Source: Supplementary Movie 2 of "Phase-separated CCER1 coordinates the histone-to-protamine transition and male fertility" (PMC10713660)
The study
The authors study CCER1, a glutamate-rich protein made in the testis and found in the nuclei of developing sperm cells (spermatids). They use mutant mice, patient gene variants and cultured cells to ask what it does and what physical state it is in.

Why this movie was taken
It is part of the tests of CCER1's physical behaviour in living cells. Cultured human HEK293T cells were transfected to make CCER1 fused to a green fluorescent protein (GFP/EGFP), so green shows where the fusion protein is and brighter green means more of it. The cells were treated with 10% 1,6-hexanediol, an alcohol used to probe whether protein assemblies are liquid-like, and imaged live by confocal microscopy before and after treatment. Single panel, green on black; 8 frames, of which about 5 are distinct. No clock, scale bar or label is visible in the first and last frames, and the frame interval and the exact moment of adding the chemical are not stated.

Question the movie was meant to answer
Does the distribution of GFP-CCER1 within the cells change when 1,6-hexanediol is applied, and if so how?

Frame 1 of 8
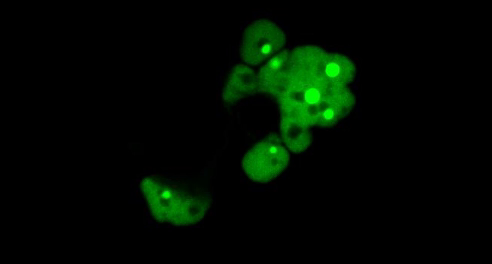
GFP-CCER1 is present in two coexisting pools in these HEK293T cells: a dilute pool spread through rounded and lobed compartments, and a concentrated pool gathered into a few compact bodies. CCER1 is nuclear in spermatids, so these compartments are probably nuclei, some lobed or overlapping; without a DNA or membrane marker I cannot assign every lobe to a cell. The dim holes, several of them beside a bright body, are probably nucleoli that exclude the protein.

In other systems, low-complexity, charged proteins can condense when many weak contacts between molecules outcompete mixing with the surroundings. Molecules in a liquid condensate keep exchanging with the dilute pool, and surface tension rounds the droplet. The smooth, nearly circular outlines of the largest bodies fit this, but a round solid aggregate could look similar, and overexpression may favour assembly.

1,6-hexanediol weakens hydrophobic contacts, so bodies held together that way should dissolve and release protein into the surrounding pool. Resistance would be harder to read: solid aggregates should resist, but so can liquid droplets held by charge, as in purified charged peptides and RNA-protein mixtures (PMC12084347), and CCER1 is rich in charged glutamate. At 10% the alcohol also freezes and compacts chromatin in human cells (PMC7898662) and may harm membranes (PMC8369800), so the test is suggestive only.

The system appears to be in its untreated, assembled state: seven distinct bodies of differing size are present, while some lobes have only the diffuse pool in this optical plane.

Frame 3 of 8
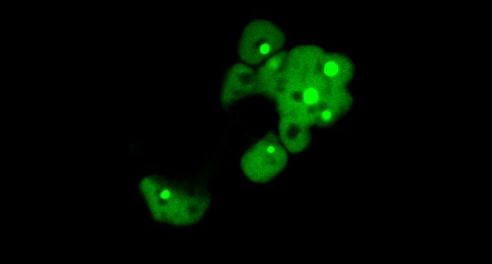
GFP-CCER1 stays condensed over this interval: all seven bodies persist, and the two largest keep their size to within a few per cent, with round outlines. There is no general dissolution yet. Their interiors are displayed at maximum brightness, so a modest loss of protein from inside them would not show. Either the hexanediol has not been added or has not reached an effective level inside the cells, or these bodies are resisting it; the frames cannot separate these.

Two bodies lose signal. The one in the small lobe beside the uppermost cell fades to a blurred patch, and the one at the edge of the main cluster shrinks by about a tenth in diameter and dims a little. They could be starting to dissolve, but the first already had a soft halo, and the bodies in the uppermost cell and in the separate cell group become about a fifth wider at the same time, with the one in the lower cell growing slightly. Those cells' own profiles also widen, so the opposite changes fit cells and bodies shifting slightly through the optical plane better than a chemical acting on all cells. Most nucleolus-like holes still exclude the protein, although the one in the lower cell becomes fainter.

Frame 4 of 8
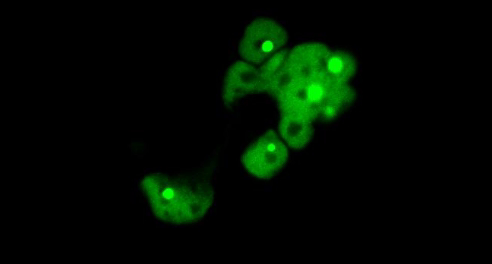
GFP-CCER1 is still in its condensed state, and the cells show no coordinated dissolution. The two largest bodies persist, as do those in the uppermost cell, the lower cell and the separate cell group. Two bodies continue to lose signal: the one in the small lobe is now only a faint elongated patch, and the small one at the edge of the main cluster has dimmed and blurred. The outline of the large central body also softens.

If hexanediol were weakening the contacts throughout, small bodies, with more surface for their volume, might be expected to go first. Yet the small body in the lower cell stays sharp and widens slightly, the one in the uppermost cell is a little larger, and the one in the separate cell group has grown by about a fifth since the previous frame. Bodies in different cells cannot feed one another, so this is not simple transfer from the shrinking ones. Meanwhile nucleolus-like holes become clearer in the lower cell and upper cluster, while others near the dimming body fade. Together these changes strengthen the earlier reading that cells are moving through the optical plane. Local early dissolution remains possible: the pool beside the softened central body is brighter, by roughly a seventh, which could be released protein or out-of-focus glow from the body.

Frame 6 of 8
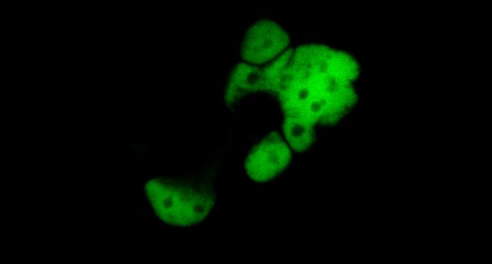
GFP-CCER1 has switched from two coexisting pools to a single dispersed one: every remaining body is gone, in all the cells within one sampled interval and regardless of size. Hexanediol has probably now reached a level that breaks the weak contacts holding the bodies together, so this weakens the earlier possibility that they resist it. In other work, droplets held purely by charge survive hexanediol (PMC12084347), so contacts involving hydrophobic groups probably matter here despite CCER1's many charges.

At least part of the protein appears to be released rather than destroyed. The diffuse pool rises by about a third in the main cluster, most strongly in the lobe and centre that held the two largest bodies, and by roughly 10-20% in the uppermost and lower cells. In the separate cell group it hardly changes although a sizeable body vanished there, so release is not visible in every cell. The bodies were displayed at maximum brightness, so a full protein balance cannot be drawn. The bright soft zones could be protein that has not yet mixed, or thicker parts of the cluster.

A focus shift cannot easily explain the loss of every body: the pair of holes beside the former edge body is visible again, yet no body sits there. Most nucleolus-like holes and the cell outlines persist, arguing against gross rupture, but the hole in the uppermost cell has largely filled in, from about 40% to 75% of the surrounding level, through a shifted plane or weaker exclusion. The result fits liquid-like condensates and disfavours solid aggregates, though broader effects of 10% hexanediol remain possible and re-formation is untested here.

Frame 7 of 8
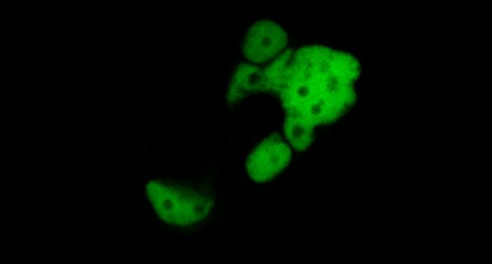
GFP-CCER1 stays dispersed, with no body re-forming in any cell, and the pool evens out within the cluster: the bright zones left in the cluster centre and in the lobe that held a large body fall by about 10-13%, while the cluster's upper margin and right-hand middle hold steady or rise slightly. The released molecules are probably still mixing, while hexanediol keeps the contacts between them too weak to condense again.

Part of the fading is not mixing, however. The pool also dims by about 5-10% in the uppermost cell, the lower cell and the separate group, which had no such bright zones, so bleaching, slight leakage or a focus change acts on all the cells. The levelling therefore gives only weak support for some of the cluster's lobes sharing one compartment; the separate uppermost cell does remain dimmer.

The nucleolus-like holes persist, and the one in the uppermost cell becomes clearer again, so GFP-CCER1 is still excluded from them after dispersal. The profiles of the uppermost cell and the separate group also look slightly smaller, by about 6-8%. In other cells 10% hexanediol can shrink nuclei (PMC8369800), but these same profiles widened while the bodies were still present, so a shifted optical plane is at least as likely.

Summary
GFP-CCER1 starts in two pools in these HEK293T cells: a dilute pool filling compartments that are probably nuclei, and dense bodies within some of them. No clock is visible, so times are frame numbers.

In frames 1–4 most bodies persist, round and sharp, and there is no general dissolution; the largest are displayed at maximum brightness, so small losses from inside them would be hidden. Two smaller bodies fade progressively through frames 3 and 4, one in the small lobe and one at the cluster edge. Over the same frames the bodies in the uppermost cell, lower cell and separate group become about 20–50% wider, which fits movement through the optical plane better than general dissolution.

Between frames 4 and 6 every remaining body disappears, large and small alike. The diffuse pool brightens by about a third in the cluster that held the largest bodies, by 10–20% in the uppermost and lower cells, and hardly at all in the separate group. At least part of the protein is therefore probably released rather than destroyed, as expected if hexanediol breaks the weak contacts holding the bodies together. In frame 7 the protein is more evenly spread through the cluster, all cells are slightly dimmer, and nothing re-forms. Most nucleolus-like holes still exclude it, although the uppermost cell's hole is much fainter in frame 6 and clearer again in frame 7, so dispersal does not erase the compartments' gross organisation.

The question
Yes: GFP-CCER1 goes from dense bodies plus a diffuse pool (frames 1, 3 and 4) to a diffuse pool alone (frames 6 and 7). The movie answers this descriptive question clearly, because bodies vanish in several separate cells while the diffuse signal rises in most of them, which focus drift alone would not easily explain.

It answers the causal question only partly. The moment of adding hexanediol is not marked, no untreated control is shown, and only five distinct images exist at an unknown interval, so dissolution speed cannot be measured. Sensitivity to hexanediol supports liquid-like condensates held by weak contacts but does not prove them, since 10% also perturbs cells broadly, including their chromatin (PMC7898662). Because purely charge-driven droplets can survive hexanediol (PMC12084347), the result also hints that charge alone does not hold these bodies together. Fusion, recovery after bleaching and reversal on washout are not shown.

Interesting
First, several bodies sit against nucleolus-like holes, as in the uppermost cell, and those holes outlast them. CCER1 bodies may form or settle at nucleolar borders; I am moderately sure of the proximity but not of contact. Three-dimensional imaging with DNA and nucleolar markers, compared with random placement, would test this.

Second, before dissolution much of the cluster has a fairly similar dilute level, yet after it the regions that held the largest bodies are the brightest. Bodies may store excess protein and partly buffer the dilute pool around a saturation concentration. Against a single fixed level, cells that all hold bodies start with pools differing about 1.6-fold, the uppermost being the dimmest, so I have low confidence. Measuring dilute signal against total expression across many cells, without display saturation, would test it.

Third, brightness evens out across the lobed cluster between frames 6 and 7, beyond a general dimming of about 5–10% seen in the separate cells. Some lobes may share one nucleus or cytoplasm; confidence is low, because bleaching or focus clearly contributes. Bleaching one lobe, with membrane and nuclear-envelope markers, would show whether protein passes between lobes.

